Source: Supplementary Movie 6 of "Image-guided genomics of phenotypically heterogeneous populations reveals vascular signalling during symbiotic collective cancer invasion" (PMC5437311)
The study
The authors pick living cells by their position in groups of human H1299 non-small cell lung cancer cells invading a 3D matrix, using a photoconvertible fluorophore and cell sorting, and grow them as separate lines. "Leader" cells come from the front of an invading chain; "follower" cells come from those trailing behind. The lines are then compared alone and mixed.

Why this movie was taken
It belongs to flat (2D) motility assays, where single cells and cell-cell contacts are easier to see than in 3D. Follower cells were plated together with RFP-expressing leader cells (about 30% leaders in the experiment described in the text). Both populations carry membrane-targeted Dendra2 (green); only leader cells also carry RFP (red), so they may look red, orange or yellow. Single panel, live confocal imaging. Frame interval, start time and scale are not given for this movie; the companion film of followers alone was taken every 10 min from 6 h after plating.

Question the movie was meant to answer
How do follower cells behave and move over time when leader cells share the dish?

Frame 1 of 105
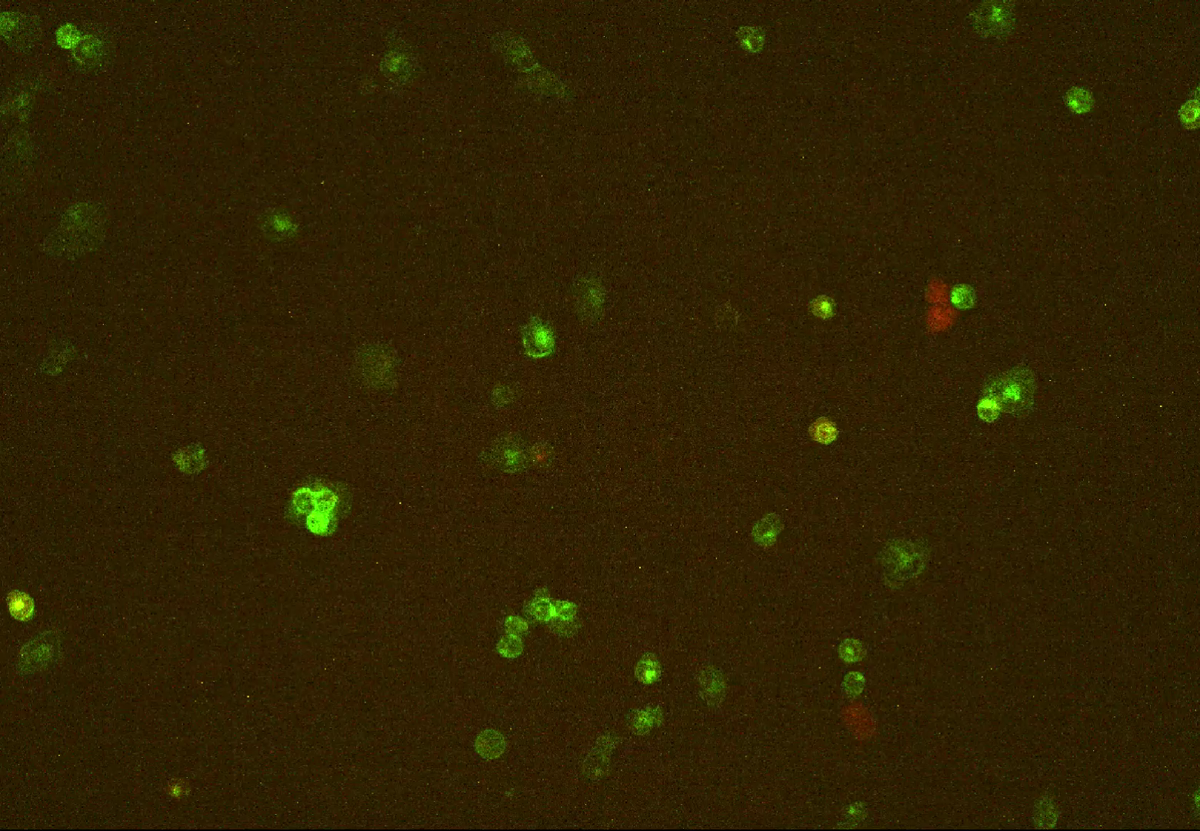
These H1299 lung cancer cells are still settling onto the dish, at an early stage of attachment and spreading. In general, integrins grip adsorbed matrix proteins, actin polymerisation pushes out lamellipodia, and actomyosin contraction pulls the body forward; cadherins and other contacts decide whether neighbours stay together or part. Followers trailed in invading chains and leaders headed them, so mixing the two asks whether leaders, through touch, secreted factors or deposited matrix, change how followers spread, move and associate.

Most cells here carry membrane Dendra2 without obvious RFP and are probably followers. A minority show RFP: a touching pair beside a Dendra2-bright cell, one lying near two small round cells, and a few round cells with both signals. RFP-dominated cells probably have weak Dendra2, so dim leaders could be miscounted.

Many cells remain round, with Dendra2 outlining a steep cell edge, while others have flattened into broader, dimmer shapes whose thin membrane contributes little signal. Brighter central patches are probably internal membranes near the nucleus. Most cells sit alone, but a few form tight groups, including a compact trio sitting on or against a flatter cell. Those groups could reflect adhesion, incomplete dissociation at plating or recent division; a single frame cannot separate these, nor reveal motility.

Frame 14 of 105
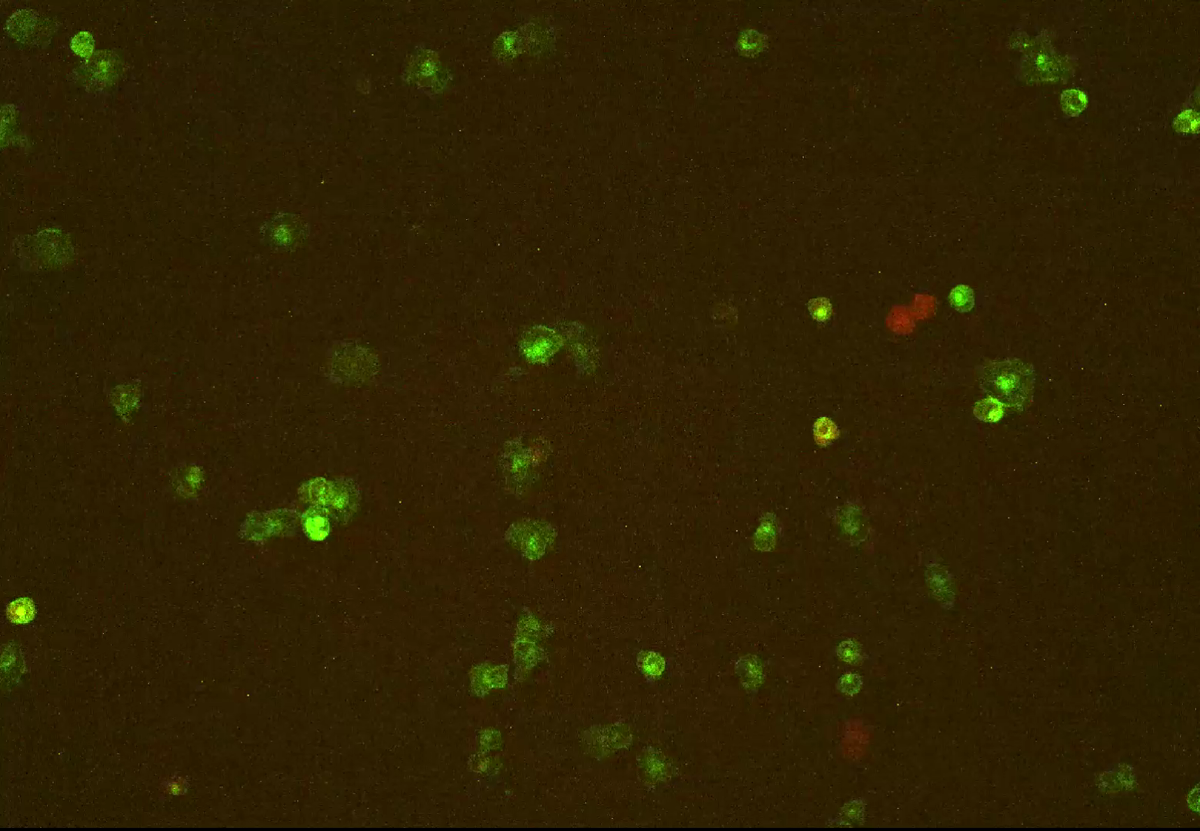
Dendra2-positive cells, probably followers, are turning from compact, rounded bodies into flatter, motile cells, and their contacts are short-lived. The tight group in the lower centre spreads and loosens. One cell pulls away, briefly joined to a neighbour by a thin membrane strand (probably a retraction fibre or tether), and is then free, while the others stay close. A cell also spreads outward from the bright trio without fully losing contact. Actin-driven protrusion and weak cell-cell adhesion would explain this.

Contacts also form: one follower leaves a dim RFP cell and later touches it again, and elsewhere two Dendra2 cells meet. Not every round cell was merely unattached: below the lower-central group, a smooth sphere present through frame 3 is two adjoining, smaller bodies by frame 4 that stay together, as expected for mitosis. The broad cell toward the lower right resolves into two that part, so it was probably overlapping cells or recent daughters.

The RFP pair stays attached, pivoting and drifting from its Dendra2-bright neighbour, which remains round. The round double-signal cells barely move. So far, followers loosen without needing leader contact, though secreted signals remain possible.

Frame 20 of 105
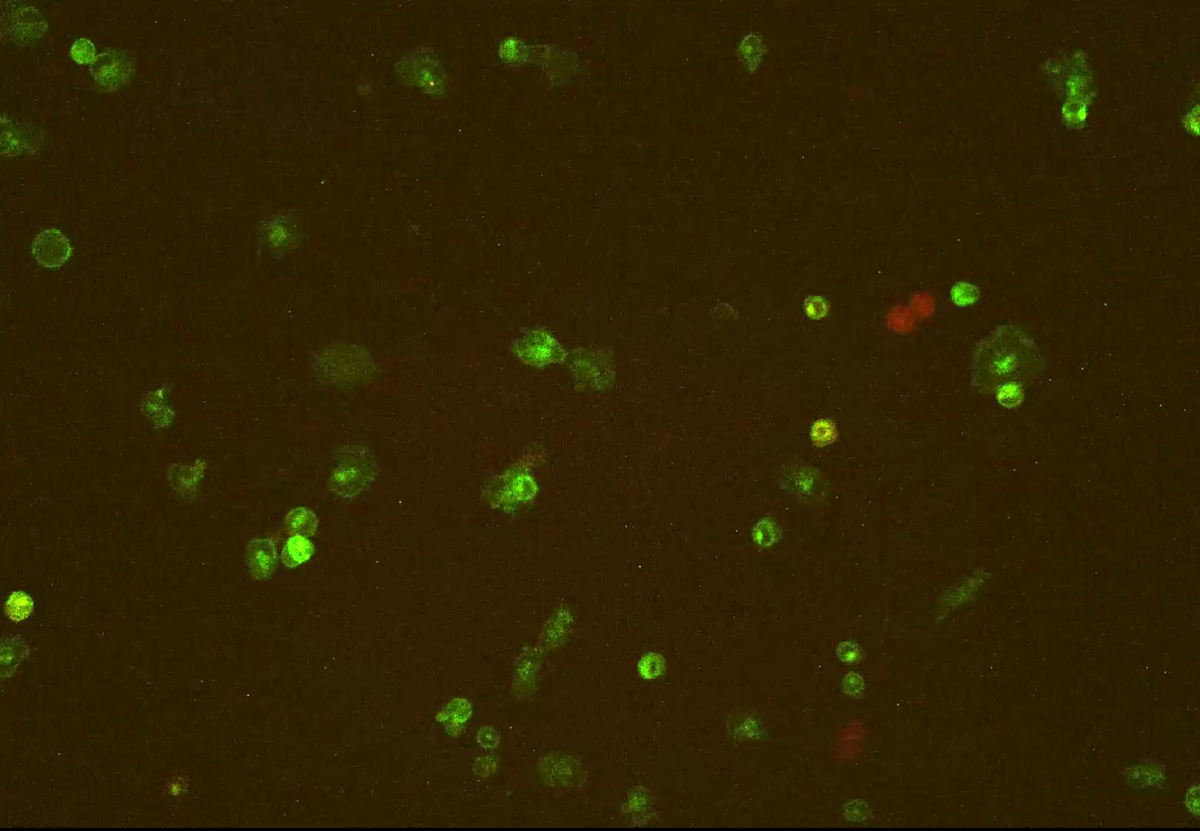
The Dendra2 cells, probably followers, keep crawling individually, and their contacts still make and break. In the bright cluster to the left of centre, the flatter cell pulls off and is separate by about frame 17. The other three stay together as the elongated one draws in its edge, so adhesion is not lost uniformly. Nearer the centre, one cell moves up to the follower beside the dim RFP cell and then overlaps it, so this joining is between followers, though leader influence can't be excluded.

Motile shapes are also sharpening. A cell at lower right stretches into a spindle, probably with front protrusion and delayed rear release, while the lower-central pair elongates end to end. Conversely, a broad cell near the left edge retracts into a smooth, crisply outlined sphere, possibly rounding for mitosis; temporary detachment is an alternative, and only a later division would decide.

The RFP pair and round double-signal cells hardly travel, so leaders here aren't visibly guiding followers.

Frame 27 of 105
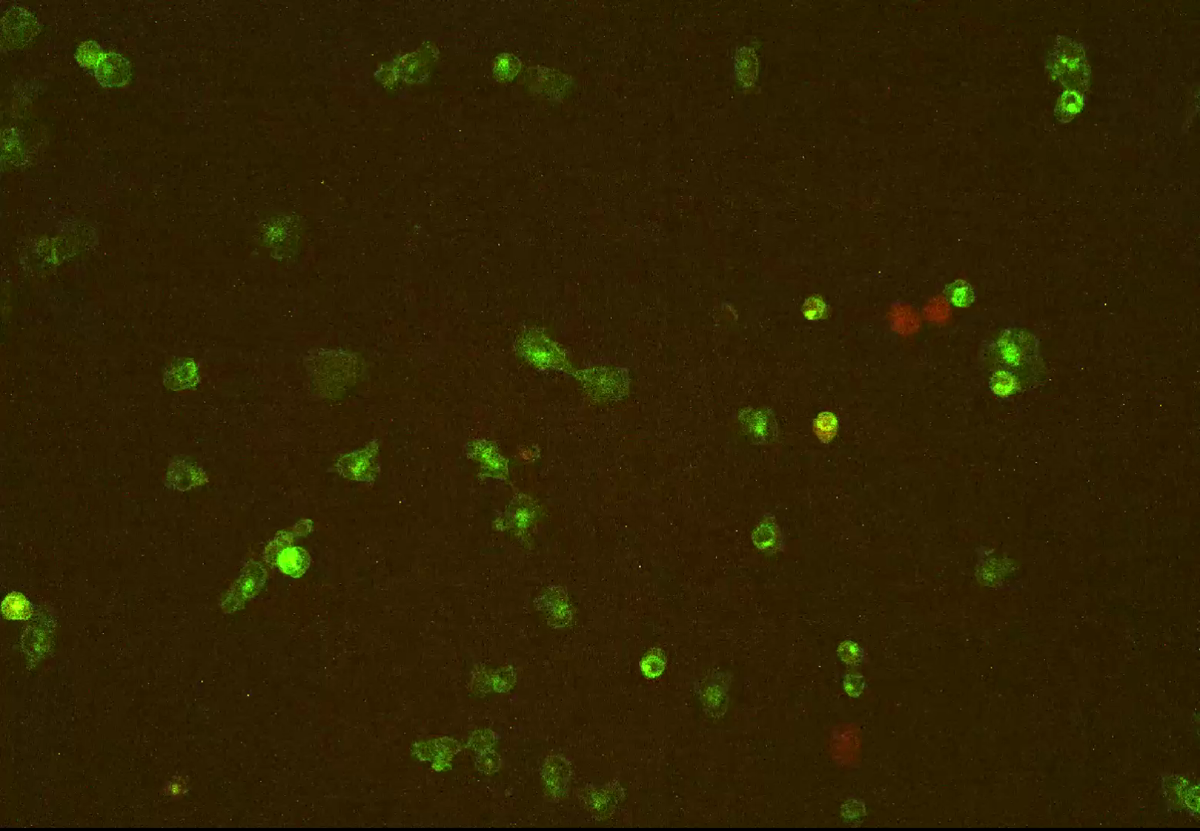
The rounded Dendra2 cell near the left edge completes division, settling the earlier uncertainty in favour of mitosis. It remains spherical through frame 21, appears as two daughters by frame 22, and these flatten quickly into a dim, adjoining pair, as expected when cortical tension falls and substrate adhesion is rebuilt. Proliferation therefore also creates cell pairs here, not just migration.

Other followers mostly pull apart. The overlapping central cells separate lengthwise, their join thinning to a strand beside the small RFP cell, while the lower-central pair parts completely. Another central pair stays linked by a tapered bridge, suggesting adhesion or trailing membrane resists their traction. In the bright cluster, the lower cell elongates outward, and the upper round cell abruptly narrows, probably crawling past its bright neighbour with a small bulb trailing. The former spindle shortens, consistent with delayed rear retraction.

One cell of the RFP pair now touches the round Dendra2-bright neighbour, but that cell neither spreads nor travels, so brief leader contact hasn't visibly mobilised it.

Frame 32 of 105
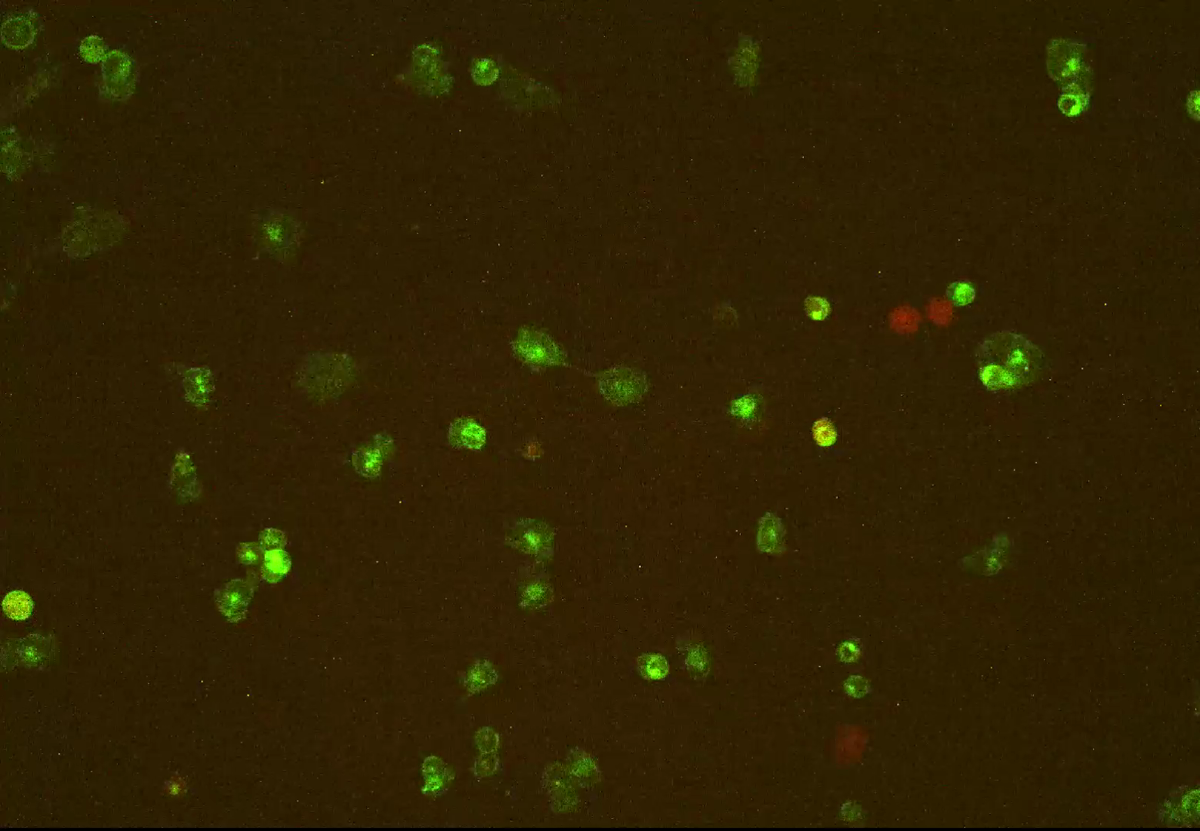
The probable followers keep exchanging partners, since their adhesions yield to traction but re-form whenever crawling cells meet. The central pair's bridge thins to a fine thread as the bodies draw apart, the geometry of a stretched membrane tether. The strand beside the small RFP cell is gone by frame 28; its upper cell then backs away from the RFP cell and compacts, while the lower one nears another follower. Low in the field, two separate cells meet by frame 29 and stay overlapped.

In the bright cluster, the narrowed upper cell now forms two small round bodies, so my crawling-past reading is doubtful; large blebs, fragmentation or overlapping cells are alternatives. At the upper left corner, a cell rounds into a smooth ring, possibly entering mitosis.

A follower touching a round double-signal cell at the left edge detaches and spreads, while that probable leader stays put. The RFP pair also barely moves, so followers still travel without visible leader guidance.

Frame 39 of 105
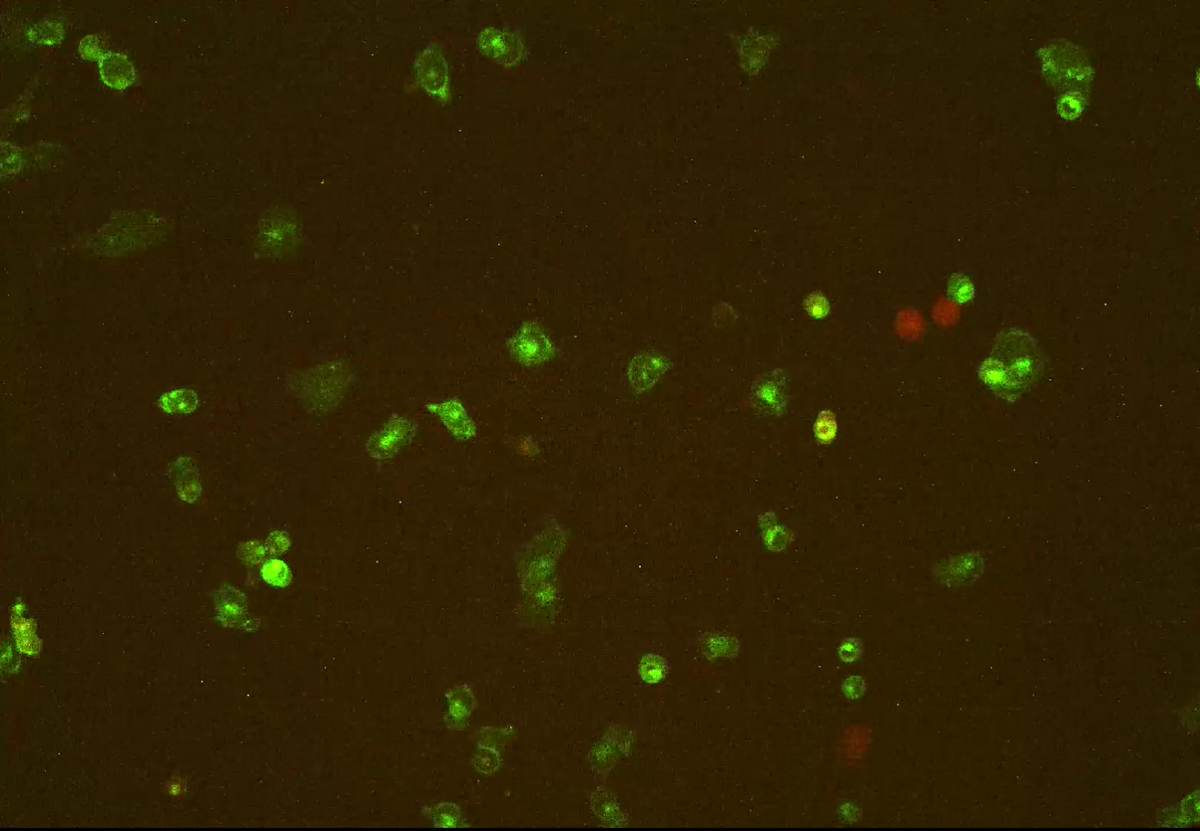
The probable followers keep making and breaking contacts as traction competes with adhesion. The central pair's tether, still intact at frame 35, has given way by frame 37, leaving a stub on the upper cell that is drawn in as the cell compacts, as expected when stretched membrane is released. The overlapped pair low in the field also separates. Below the centre, however, two cells meet at frame 33 and stay overlapped as they flatten and elongate together. The follower near the small RFP cell narrows and pushes a process away from it.

In the bright cluster, two similar-sized bodies persist, making my blebbing reading less likely and division of the upper round cell more likely. The ring-shaped cell at the upper left corner stays round through frame 37, then becomes elongated; a division cannot be confirmed there.

The long-static double-signal cell at the left edge, a smooth sphere through frame 37, abruptly becomes irregular at frame 38 and is elongated and lobed by frame 39. Cytokinesis with surface blebbing would fit, as would blebbing or spreading alone. The RFP pair hardly travels, so follower motility still shows no visible leader guidance.

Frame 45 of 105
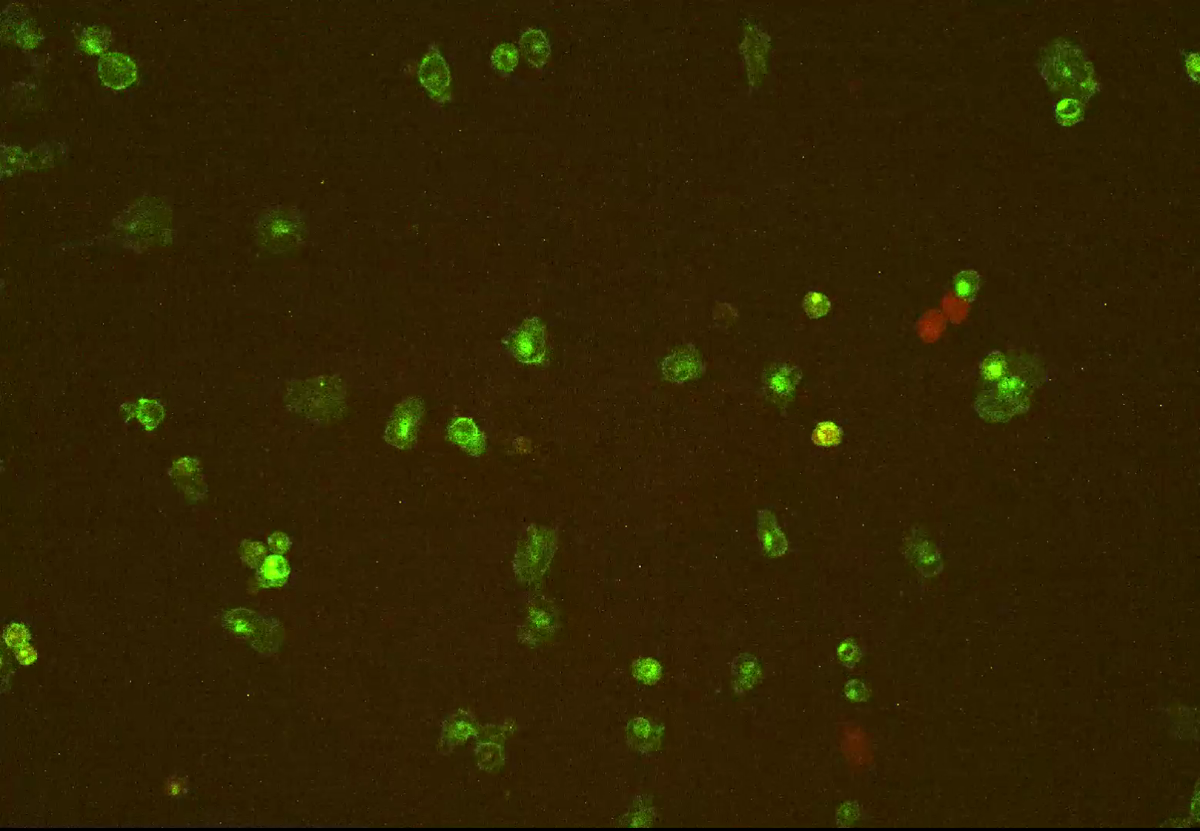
The probable followers keep crawling as individuals, and traction again splits overlapping cells. The pair that had flattened together below the centre draws apart lengthwise, leaving a faint join by frame 45. Near the top, an overlapped pair resolves into two compact bodies by frame 44. I favour separation because no single mitotic sphere precedes it, though division can't be excluded. Contacts still form too: low in the field, two followers meet by frame 41 and stay joined.

Polarity is renewed cell by cell. The follower below the bright cluster extends a broad, dim sheet by frame 45, probably a lamella, while a flat cell at upper left trails a thin tail, probably from slow rear release. Near the left edge, another rounds and then pushes out irregular protrusions as it moves.

The double-signal cell at the left edge is two-lobed at frame 40 and two round bodies by frame 44, so a leader has probably divided. Both bodies carry RFP, in shares of roughly 54 and 46 per cent at frame 44, as expected when one cell's cytoplasm is partitioned at cytokinesis; fragmentation would be expected to give less even pieces. The RFP pair closes its gap, still touching its Dendra2-bright neighbour, which remains round, so lasting leader contact hasn't visibly mobilised it.

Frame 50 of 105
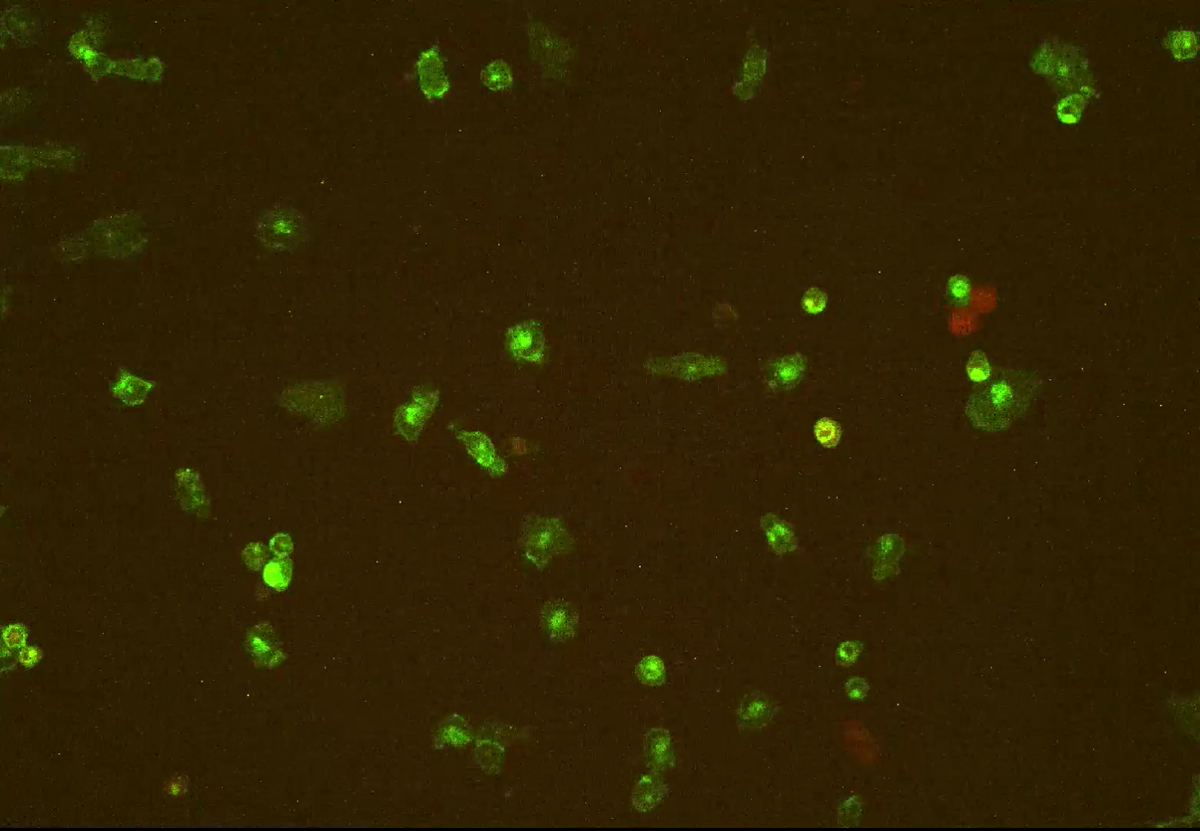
The probable followers keep repolarising one by one, and another has divided. The ring-edged cell at the upper left stays spherical through frame 47, appears as two small, adjoining bodies at frame 48, and by frame 50 is a dumbbell whose two bodies have moved apart along a bridge. That is the sequence of mitotic rounding, cytokinesis and daughters crawling apart before abscission, although a crowded neighbour touches one daughter. Another cell along the top rounds from frame 46 to 48, then becomes irregular and lengthened by frame 50, without resolvable daughters yet.

The cell with the thin tail at upper left shifts its body toward that process, so it was probably a leading protrusion, correcting my slow-release reading. The follower below the bright cluster, by contrast, withdraws its broad sheet, suggesting its adhesions did not stabilise. Right of centre, a cell stretches into a spindle.

The lower-central strand is gone by frame 50, while two followers nearby meet and stay joined. The RFP pair swivels around its still-round Dendra2-bright neighbour, again without visibly mobilising it.

